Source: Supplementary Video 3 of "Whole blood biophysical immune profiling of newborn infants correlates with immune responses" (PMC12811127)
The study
The authors placed a compact microfluidic system (BLIPI) in a neonatal intensive care unit and used it to measure the size and deformability of immune cells in about 50 µl of whole blood from term infants (cord blood) and preterm infants (arterial blood). Blood flows through a pillar array that deflects cells onto different paths according to size and deformability. Faster flow compresses cells and is used to test deformability.

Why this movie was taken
It illustrates the readout. Top: unstained transmitted-light view of the chip's detection region; pink (magenta) marks are white blood cells detected by the software. Bottom: histogram of the detected cells; horizontal axis, apparent diameter (6-12 µm, 200 nm bins); vertical axis, percentage of cells. N is the number of cells counted. The printed clock runs from 0m1s to 4m26s. The frames have no scale bar. Which infant the blood came from and the flow rate are not stated. Videos 3 and 4 are cited together, and how they differ is not stated.

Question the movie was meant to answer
Where across the outlet are white blood cells detected, and what apparent-size distribution builds up during the run?

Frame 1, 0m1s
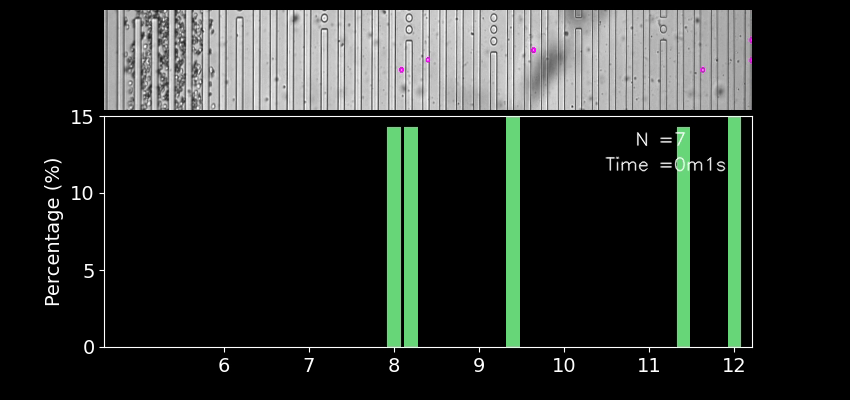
The system is whole blood from a newborn, sorted cell by cell as it flows through a pillar array. Red cells are small, flexible discs that can tilt and fold, so they slip between pillars and follow the flow. Leukocytes, which are rounder, nucleated and stiffened by their cortex, are bumped sideways at each pillar; the larger or less compressible the cell, the farther it travels across the outlet. Exit position therefore gives an apparent diameter that combines true size with deformability. In adult blood sorted this way, faster shear squeezes leukocytes and lowers their apparent size, and labelled T cells and neutrophils exit with distinct but overlapping distributions (PMC4213443); this unstained view cannot assign types.

At 1 s the separation is already established: a dense stream, almost certainly red cells, fills the lanes at the small-diameter side, below about 6 µm, while the marks are scattered from about 8 µm to the far edge. Only seven detections are counted, so each adds 14.3%, and they are probably fewer cells. The bars at 9.4 and 12 µm must hold two each, but the 9.4 µm pair nearly coincides, as one cell recorded twice would. The 12 µm pair sits on the very border of the imaged field, and a companion recording of the same chip opens with an equally spaced pair there, so it is probably a false detection rather than two very large leukocytes. No population structure shows yet.

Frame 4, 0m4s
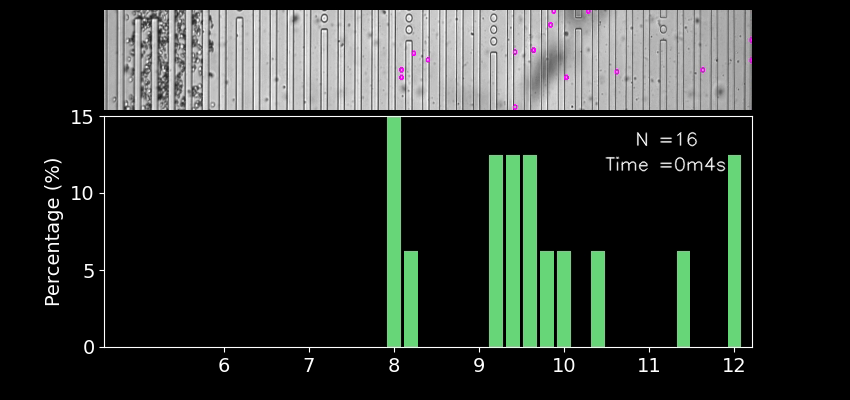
Leukocytes keep arriving in the outlet, and most of the new detections have an intermediate apparent size. Of nine added, seven fall between about 9.2 and 10.4 µm and two near 8 µm; none joins the far edge. The 12 µm bar, probably a false detection at the image border, shrinks only because its two counts are now shared among 16. Earlier marks stay where they were, so the marks record past detections rather than cells now in view.

Detections come unevenly: two, then none, then six or seven in successive seconds. Sparse leukocytes carried at random among far more numerous red cells could produce this. So could repeat counting: the two new 9.2 µm marks lie one below the other at exactly the same lateral position, as one leukocyte seen twice on its way down a lane would.

A small group near 8 µm and a broader one around 9-10 µm could foreshadow lymphocytes and larger myeloid cells, but the gap between them rests on too few cells to trust. The presumed red-cell stream remains below 6 µm, so sorting appears steady.

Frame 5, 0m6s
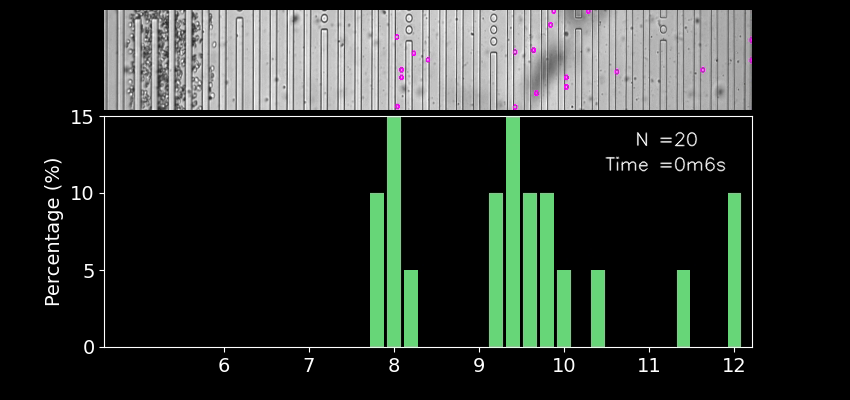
The leukocytes again fall in the two apparent-size ranges already occupied, but this adds little weight to the idea of two populations. Of four new detections, two are at 7.8 µm, the smallest yet counted, and the other two add to the 9.4 and 9.8 µm bins. The two 7.8 µm marks lie on one line along the flow and appeared together, so they are probably one cell recorded twice. Six detections now lie at 7.8-8.2 µm and eleven at 9.2-10.4 µm, with none between.

In other blood work, a smaller lymphocyte-rich group beside a larger granulocyte and monocyte group would give this pattern. A softer cell of larger true size could also be deflected less and join the lower group, and stepwise sorting by the pillar array could exaggerate the gap. Twenty detections, at 5% each, cannot decide between these.

Nothing is added above 10.4 µm, so the 12 µm bar falls to 10% only by dilution. The presumed red cells stay below 6 µm, well clear of even the smallest marked leukocytes.

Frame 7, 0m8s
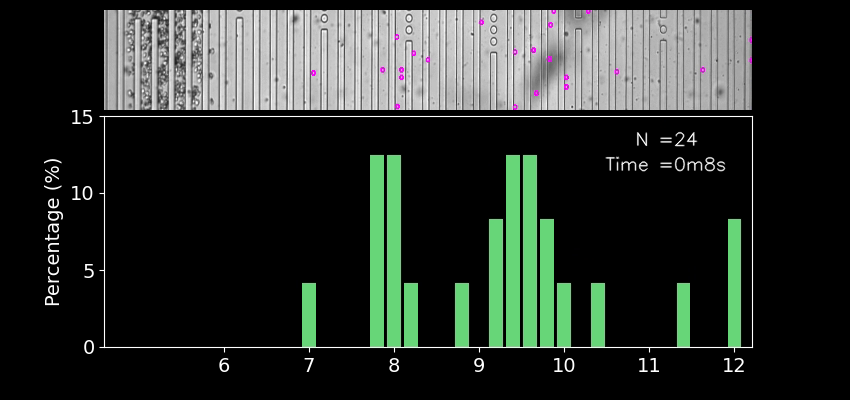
The leukocytes now fill in more of the deflection range, so the lower and upper groups look less cleanly separated. Of four new cells, one arrives first at 8.8 µm, inside the gap that was empty at 6 s; three more follow within about a second, at 7.0, 7.8 and 9.6 µm. Seven cells now lie at 7.8-8.2 µm and twelve at 9.2-10.4 µm, so two groups remain plausible, but their boundary is probably a continuum of size and stiffness rather than a true break.

The 7.0 µm cell is the least deflected so far. It could be a small lymphocyte or an unusually compliant leukocyte. A nucleated red cell, which newborn blood can contain, or a red-cell doublet might also be detected there; one unstained cell cannot settle this. It still exits apart from the dense stream below 6 µm, presumably red cells, so it is not simple overflow from it.

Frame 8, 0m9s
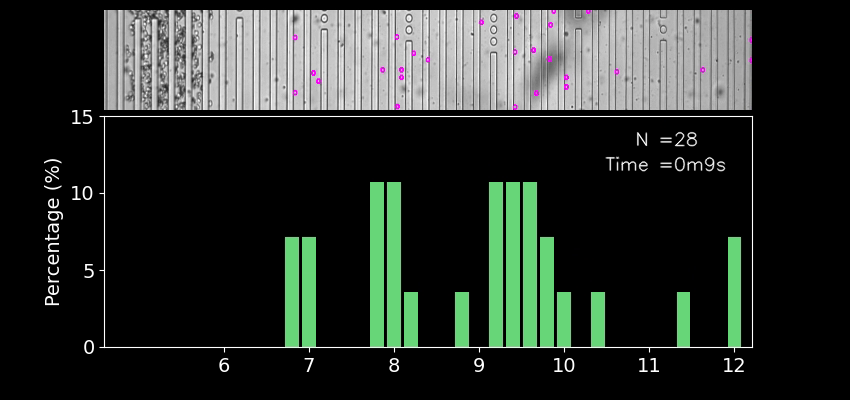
The leukocyte distribution has gained a small-diameter arm: of four new detections, two are at 6.8 µm, now the lowest value, one at 7.0 µm and one at 9.2 µm. The two 6.8 µm marks appeared together on one line along a single lane, so they are probably one cell recorded twice. Even so, three separate positions at 6.8-7.0 µm mean that the cell seen at 8 s was not an isolated outlier. Seven detections remain at 7.8-8.2 µm and thirteen at 9.2-10.4 µm.

Small lymphocytes, with little cytoplasm around the nucleus, are a plausible source. More compliant leukocytes, nucleated red cells or red-cell doublets remain possible. The empty stretch between 7.0 and 7.8 µm could separate cell types, but at 3.6% per detection chance could also leave it.

Once the pair is taken as one cell, only two small cells need have arrived within the second, which calls for no special bunching. The presumed red-cell stream has not spread past 6 µm, which argues against a general loss of sorting.

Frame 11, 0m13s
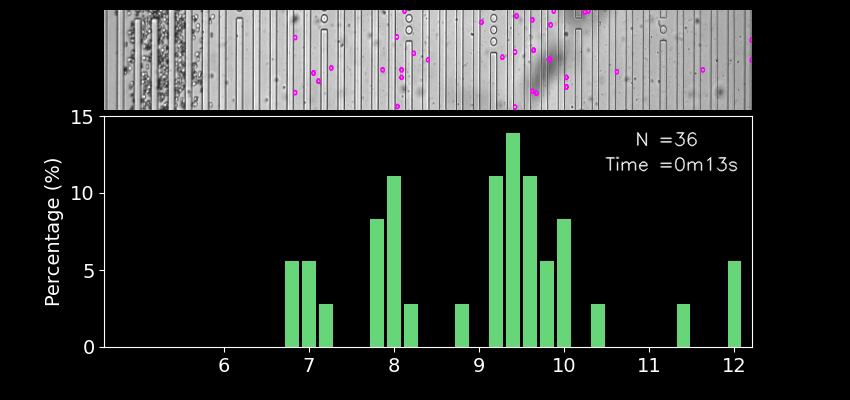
The leukocytes are now concentrating in the intermediate deflection range, giving the distribution its first clear main group. Six of the eight new detections fall between 9.2 and 10.0 µm, so 9.2-10.4 µm now holds 19 of 36. In other blood work, granulocytes and monocytes are typically the larger leukocytes, so they probably contribute most here, although stiffness could shift the cells too.

The other two are at 7.2 and 8.0 µm. The first raises the small-diameter arm to five and narrows the gap below 7.8 µm, which fits a spread of small or compliant cells, possibly lymphocytes, better than a sharp class.

Detections stay uneven: five by 10 s, none by 12 s, then three by 13 s. Part of this is probably repeat counting rather than leukocytes travelling together. Two marks at 9.4 µm share one line along the lane, and two of the last three crowd into the 10.0 µm bin, so the eight may be about six cells. The presumed red-cell stream still stays below 6 µm, so sorting remains stable.

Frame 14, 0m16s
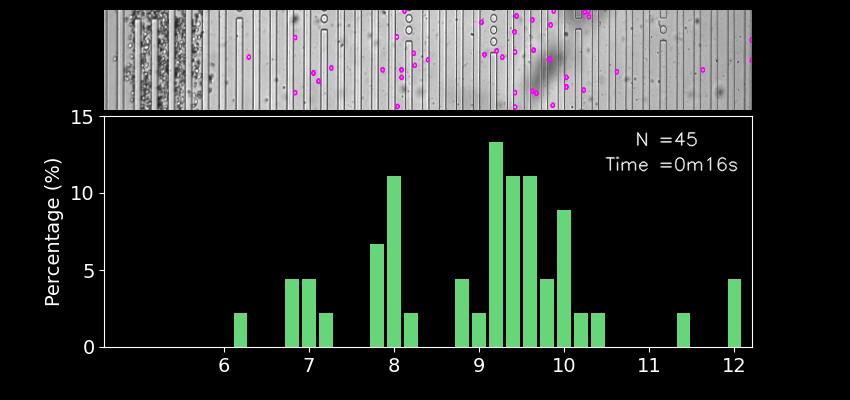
The main group of leukocytes grows and extends toward smaller apparent diameters. Seven of nine new detections fall between 8.8 and 10.2 µm, including the first at 9.0 µm, so 8.8-10.4 µm now forms an unbroken run holding 27 of 45. The tallest bin moves from 9.4 to 9.2 µm by one count, and two of the 9.2 µm marks lie on one line in the same lane as one cell seen twice would, so this is not softening or shrinkage. A mixed granulocyte and monocyte population varying in size and stiffness could give the group's breadth.

A fifth count joins the 8.0 µm bin and brings the lower group to nine, so it persists, with nothing between 8.2 and 8.8 µm. The remaining detection, at 6.2 µm, is the least deflected yet. Being so near the presumed red-cell stream, it could be a nucleated red cell or red-cell doublet as easily as a small lymphocyte; the stream itself has not spread past 6 µm.

Detections come at two, one, then six in successive seconds. Nothing is added above 10.4 µm, so that tail is only diluted.

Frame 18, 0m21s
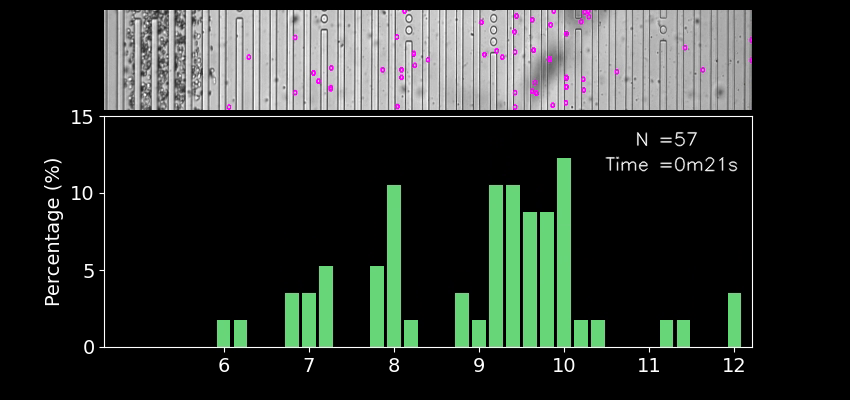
The leukocyte population keeps its overall shape as counts rise: 8.8-10.4 µm gains seven of twelve new detections and stays at 60% (34 of 57). Within it, three counts at 9.8 µm appear within one second, stacked along the same line of one lane, and three at 10.0 µm within another. Each trio is probably one or two cells recorded repeatedly as they travel down the lane. The flatter top and the move of the tallest bin to 10.0 µm, by one count, therefore do not show larger or stiffer leukocytes arriving. A mixture of granulocytes and monocytes could produce the group's breadth.

One detection at 11.2 µm is the first new member of the sparse far tail since the opening seconds; it could be a large monocyte, an activated or stiff leukocyte, or a doublet. Two join 7.2 µm in different seconds, and one at 6.0 µm lies beside the presumed red cells, making its identity especially uncertain.

The lower group now holds ten, with 8.4-8.6 µm still empty.

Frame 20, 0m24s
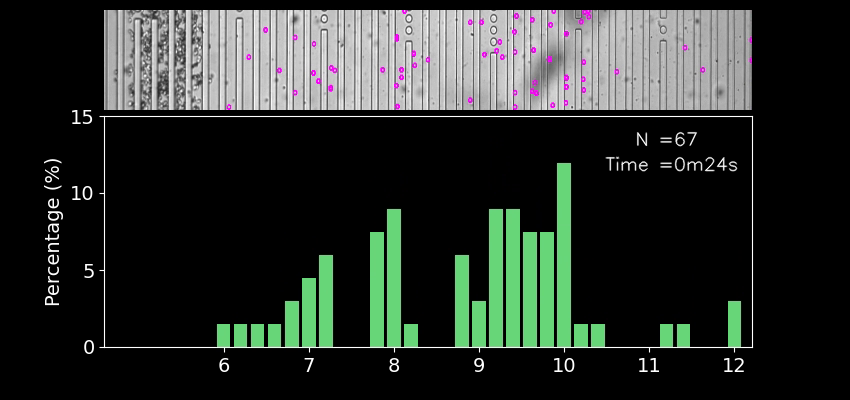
The leukocytes arriving now exit mostly toward smaller apparent diameters, so the small arm grows faster than the main group. Of ten new detections, four are at 6.4-7.2 µm, in four different lanes, and two at 7.8 µm. The arm now runs unbroken from 6.0 to 7.2 µm and holds 13 of 67, while the 8.8-10.4 µm group rises from 34 to 38 but slips to 57%. Small lymphocytes varying in size and compliance could give such a spread. The newly filled 6.4 and 6.6 µm bins also lie where nucleated red cells or doublets might be detected.

Three of the four joining the main group are at 8.8-9.0 µm, and one at 10.0 µm. However, the two at 8.8 µm, like the two at 7.8 µm, lie on one line in one lane and are each probably a single cell seen twice, so the lower shoulder is hardly broader. With only about eight cells, chance arrival could explain the lean toward small diameters; a general softening of the leukocytes is not shown.

The 7.4-7.6 and 8.4-8.6 µm gaps stay empty, keeping three clusters plausible. The presumed red cells remain below 6 µm, so there is no sign that sorting is failing.

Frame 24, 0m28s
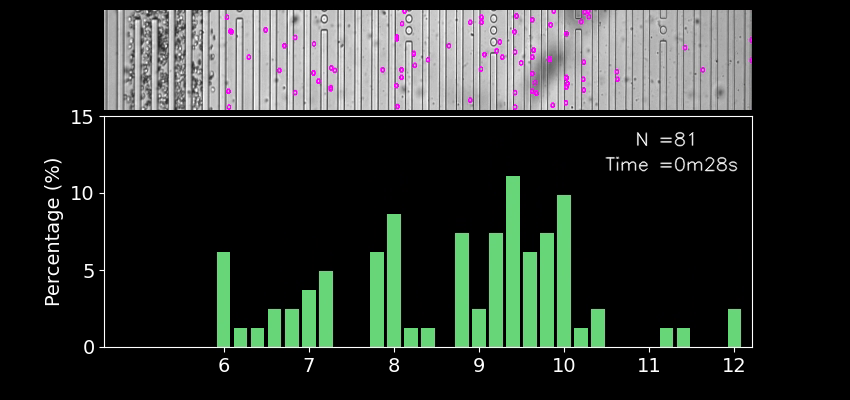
The leukocytes still feed mainly the larger group, while the boundary with the presumed red cells becomes less clear. Of 14 new detections, seven join 8.8-10.4 µm, three of them at 9.4 µm, so this group holds 45 of 81 (56%). The peak returns to 9.4 µm by one count, which fits sampling around a broad population, probably granulocytes and monocytes.

Four counts enter the 6.0 µm bin within about two seconds, raising it from one to five. The first two marks almost coincide, so they are probably one object recorded twice, and the burst may be only two to three objects. A few more presumed red cells also lie close to 6 µm than in the preceding seconds, so some detections could be red-cell doublets or nucleated red cells carried at the edge of the stream. Small lymphocytes remain possible. Without this bin, the small arm gains just one.

A detection at 8.4 µm narrows the gap below the main group, again favouring a continuum; 7.4-7.6 µm stays empty.

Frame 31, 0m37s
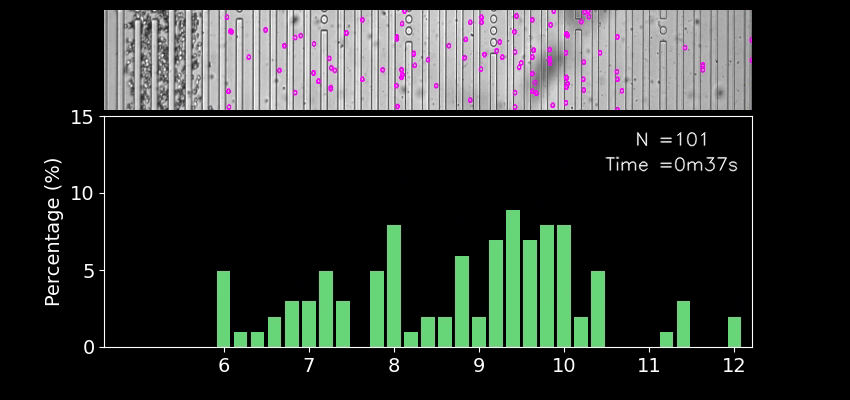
The leukocytes now bridge the gap between the lower and main groups, so their apparent sizes form one unbroken range from 7.8 to 10.4 µm. Three of 20 new detections fill 8.4-8.6 µm, in separate seconds or lanes, and three open the 7.4 µm bin, leaving only 7.6 µm empty. This favours overlapping lymphocyte and myeloid ranges, blurred by stiffness, over cleanly separated classes.

The main group gains nine (54 of 101, 53%), eight of them at 9.6-10.4 µm. Its top flattens because the 9.4 µm peak gains none. Three counts reach 10.4 µm within about a second at the end, but two lie on the same line along one lane, so this may be two cells or even one; it does not show leukocytes enlarging or stiffening. The same applies to the far tail, where two counts at 11.4 µm appear together with nearly overlapping marks, and to two of the three at 7.4 µm.

Nothing joins the 6.0 µm bin, and fewer presumed red cells lie near that boundary. The earlier burst there was therefore brief, consistent with stray red cells but not proving it.

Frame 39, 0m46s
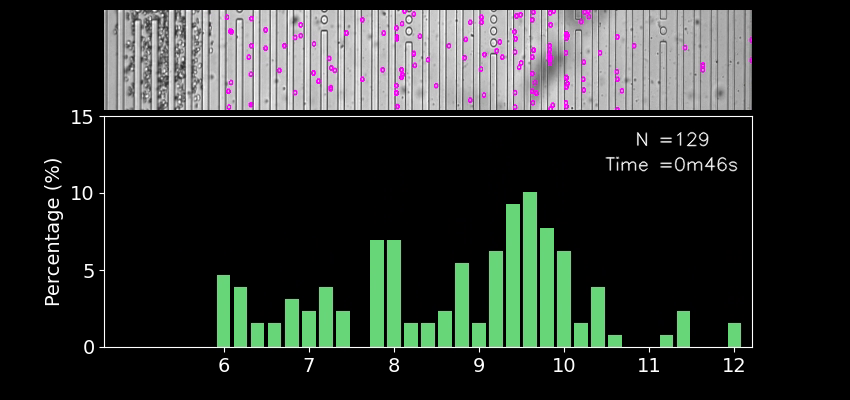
The leukocytes now begin to form a crest at 9.6 µm, and repeated counting of single cells becomes plain. The last four counts all enter the 6.2 µm bin within about a second, and their marks are evenly spaced along one line of one lane. Four cells would hardly keep such spacing, so this is most likely one cell recorded at successive positions as it moved down the lane. It is not a burst of small leukocytes or stray red cells, and its type is unknown.

Of 28 new detections, 11 are at 9.4-9.8 µm and none at 10.0-10.4 µm, so the flat top of the main group becomes a single crest at 9.6 µm (13 counts). The six new counts there come in four separate seconds, so the crest does not rest on one cell. The group still holds 52% (67 of 129), so its shape changed, not its share.

Four counts raise the 7.8 µm bin to nine, level with 8.0 µm, but three of them came within one second in one lane. Only seven lie at 8.2-8.6 µm; this shallow trough could separate lymphocyte-rich and myeloid-rich populations, but repeats and small numbers are enough to explain it. The dense stream stays below 6 µm, and 7.6 µm stays empty.

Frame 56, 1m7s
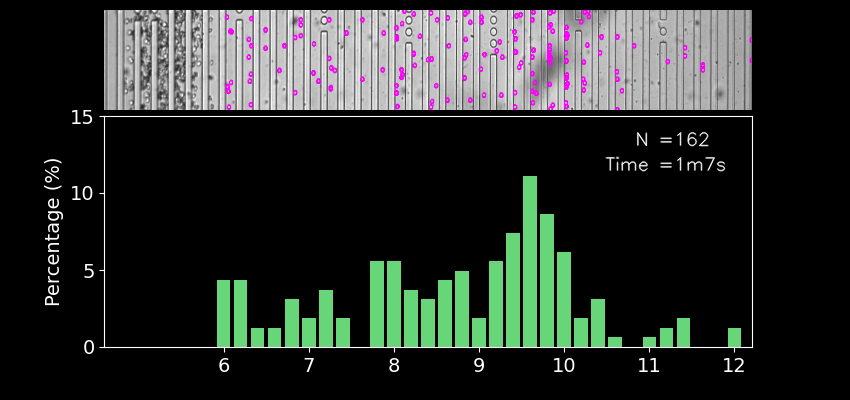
The leukocytes now fill the trough between the two peaks, so the distribution looks less like two cell classes. Of 33 new detections, 11 are at 8.2-8.6 µm, raising that stretch from 7 to 18, while 7.8-8.0 µm gains none. Repeats in single lanes reduce those 11 to about seven cells, still enough to fill the trough. Overlapping lymphocyte and myeloid ranges blurred by stiffness remain plausible.

Detections slow to about one per second until 1m0s, then recover. Of the next nine, eight are at 8.2-8.8 µm; of the last nine, seven are at 9.6-10.0 µm. These runs contain three lanes and three lanes, respectively, that each gained two or three counts within one second, so a few cells counted repeatedly produce most of the apparent swing. Nothing here shows cells softening and then stiffening.

The crest at 9.6 µm grows to 18 counts, while the main group holds 51% (82 of 162). The 7.6 µm bin is still empty beside nine counts at 7.8 µm; with so few cells, chance, lane geometry or a real gap could each cause this. The presumed red cells stay below 6 µm.

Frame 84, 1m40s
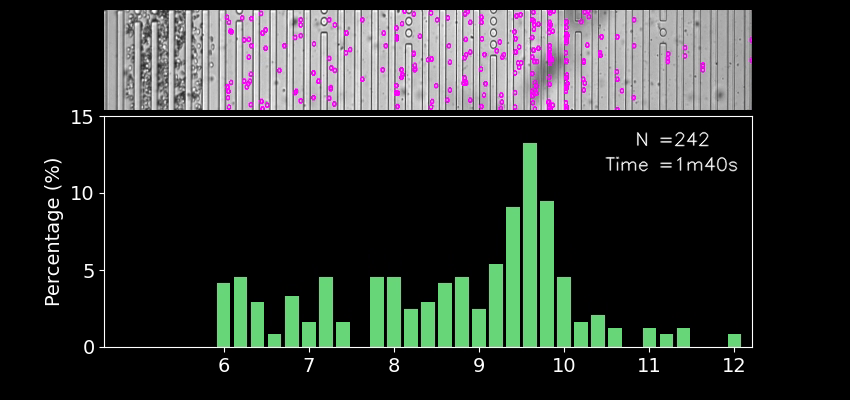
The leukocytes now gather into one dominant apparent-size class. Of 80 new detections, 33 are at 9.4-9.8 µm, so these three bins rise from 27% to 32% and the 9.6 µm crest reaches 32 counts. Some of the height comes from single cells counted up to four times in a lane, but the concentration remains when each lane is counted once per second. The wider 8.8-10.4 µm group barely gains share (51 to 52%), so its members are concentrating around a stable centre. That fits one abundant cell type of similar size and stiffness, probably granulocytes. The 10.0 µm bin gains only one, leaving a steeper upper side than lower side, though small numbers could shape that edge.

Detections rise from about 1.5 to 3 per second without moving the crest. After 1m24s, 11 of 44 fall at 6.0-6.4 µm, spread over 16 s and representing about eight cells. Small lymphocytes could supply these, but nucleated red cells or doublets remain possible beside the presumed red-cell stream, which still stays below 6 µm.

The 7.6 µm bin stays empty at 242 counts. In a companion recording of the same chip this lane collects about 6% of detections, so the lane is not closed; chance or a real scarcity of cells at this apparent size under these conditions is likelier.

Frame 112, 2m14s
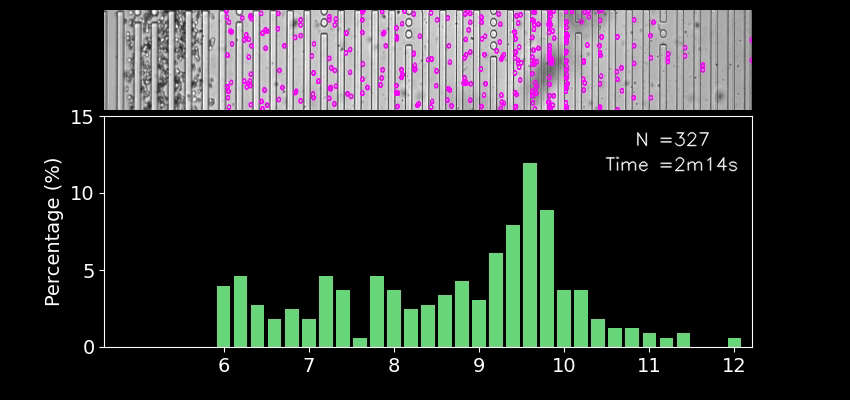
The leukocytes keep a stable centre while detections spread around it, so the main class looks slightly broader than at 1m40s. Of 85 new detections, 17 are at 9.4-9.8 µm, so those bins fall from 32% to 29%, while 9.2 µm gains seven and 10.2 µm eight. The 10.2 µm gain comes from only about four cells, up to three counts each, so much of the broadening on the upper side is repeat counting. The crest stays at 9.6 µm (39 counts), and 8.8-10.4 µm still holds 51%. One abundant type, probably granulocytes, varying in size and stiffness fits this.

Above it, 10.8 µm gains its first four counts, from about three cells, perhaps monocytes or stiffer granulocytes, but nothing joins 11-12 µm.

Detections rise to nearly 4 per second after 2m8s, and 11 of those last 23 fall at 6.2-7.4 µm, five at 7.4 µm. Repeats shrink these to about seven of 17 cells, three at 7.4 µm, so uneven arrival is enough to explain the lean; small lymphocytes are a plausible source. Two counts finally enter 7.6 µm, so that position is reachable, though still sparse. The presumed red cells remain below 6 µm, so sorting holds.

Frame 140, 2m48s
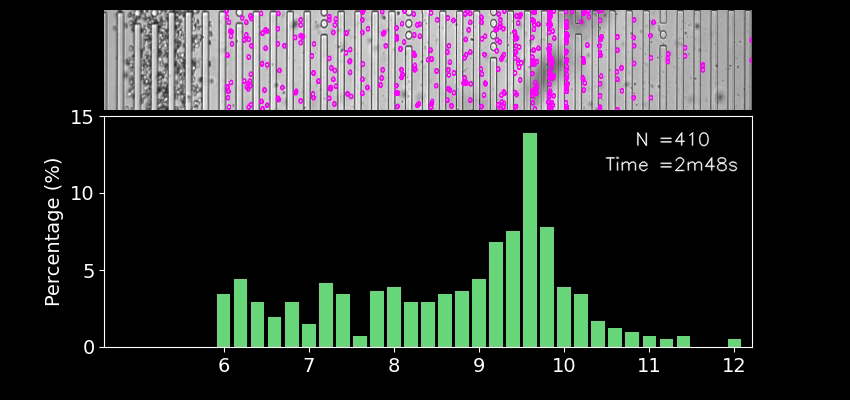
The leukocytes keep the same main apparent-size class, and its crest rises without shifting. Of 83 new detections, 18 are at 9.6 µm but only three at 9.8 µm. The crest therefore reaches 14% (57 counts), while 9.4-9.8 µm together barely change share (29%) and 8.8-10.4 µm edges up to 53%. The 18 counts come from about 11 cells, some recorded two or three times, and about half of the detections between 2m20s and 2m25s fall in this one bin, after which its share stays nearly level. A chance run enlarged by repeat counting is therefore likelier than a sample becoming more uniform. In a companion recording of the same chip this lane collects almost nothing, so the lane does not always attract cells, and a real excess of cells with this size and stiffness, probably granulocytes, remains the better reading of the crest itself.

The lower shoulder also fills, with eight counts each at 9.0 and 9.2 µm, so a smooth gradient toward smaller or more compliant cells fits better than a separate class.

Detections slow to about one per second around 2m40s and recover to nearly three, with no shift in the crest. The 6.0-7.4 µm arm holds about a quarter, so the earlier small-cell run did not continue. The presumed red cells remain below 6 µm.

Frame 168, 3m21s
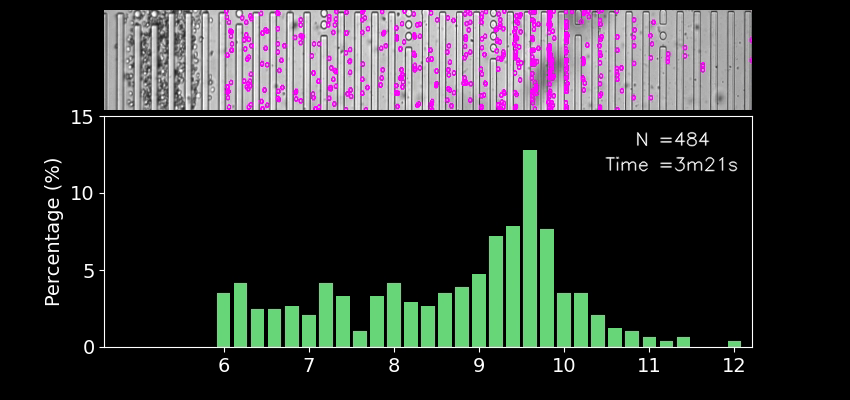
The leukocytes now repeat an established apparent-size distribution rather than build a new one. Of 74 new detections, 40 are at 8.8-10.4 µm, so that group stays at 53%, and the 6.0-7.4 µm arm stays at 25%. Such stable shares suggest that the incoming mixture, probably granulocyte-rich with a smaller lymphocyte-rich part, hardly changes, and neither does its stiffness.

Only the crest's shape shifts. None of the first 38 new detections enters 9.6 µm; then four of 14 do between 3m10s and 3m15s, as two closely timed pairs that may be only two cells, leaving it at 62 counts (13%). Meanwhile 9.2 and 9.4 µm gain seven each, so the crest gets less sharp without moving. A four-count jump at 7.0 µm within one second likewise reflects only one or two cells, not a new group of small leukocytes.

Detections swing between about four per second and one without moving the crest. Repeat counts and random arrival of sparse cells account for most of such swings, so altered sorting need not be invoked. Nothing joins 11-12 µm, so very large or stiff leukocytes remain rare, and the presumed red cells stay below 6 µm.

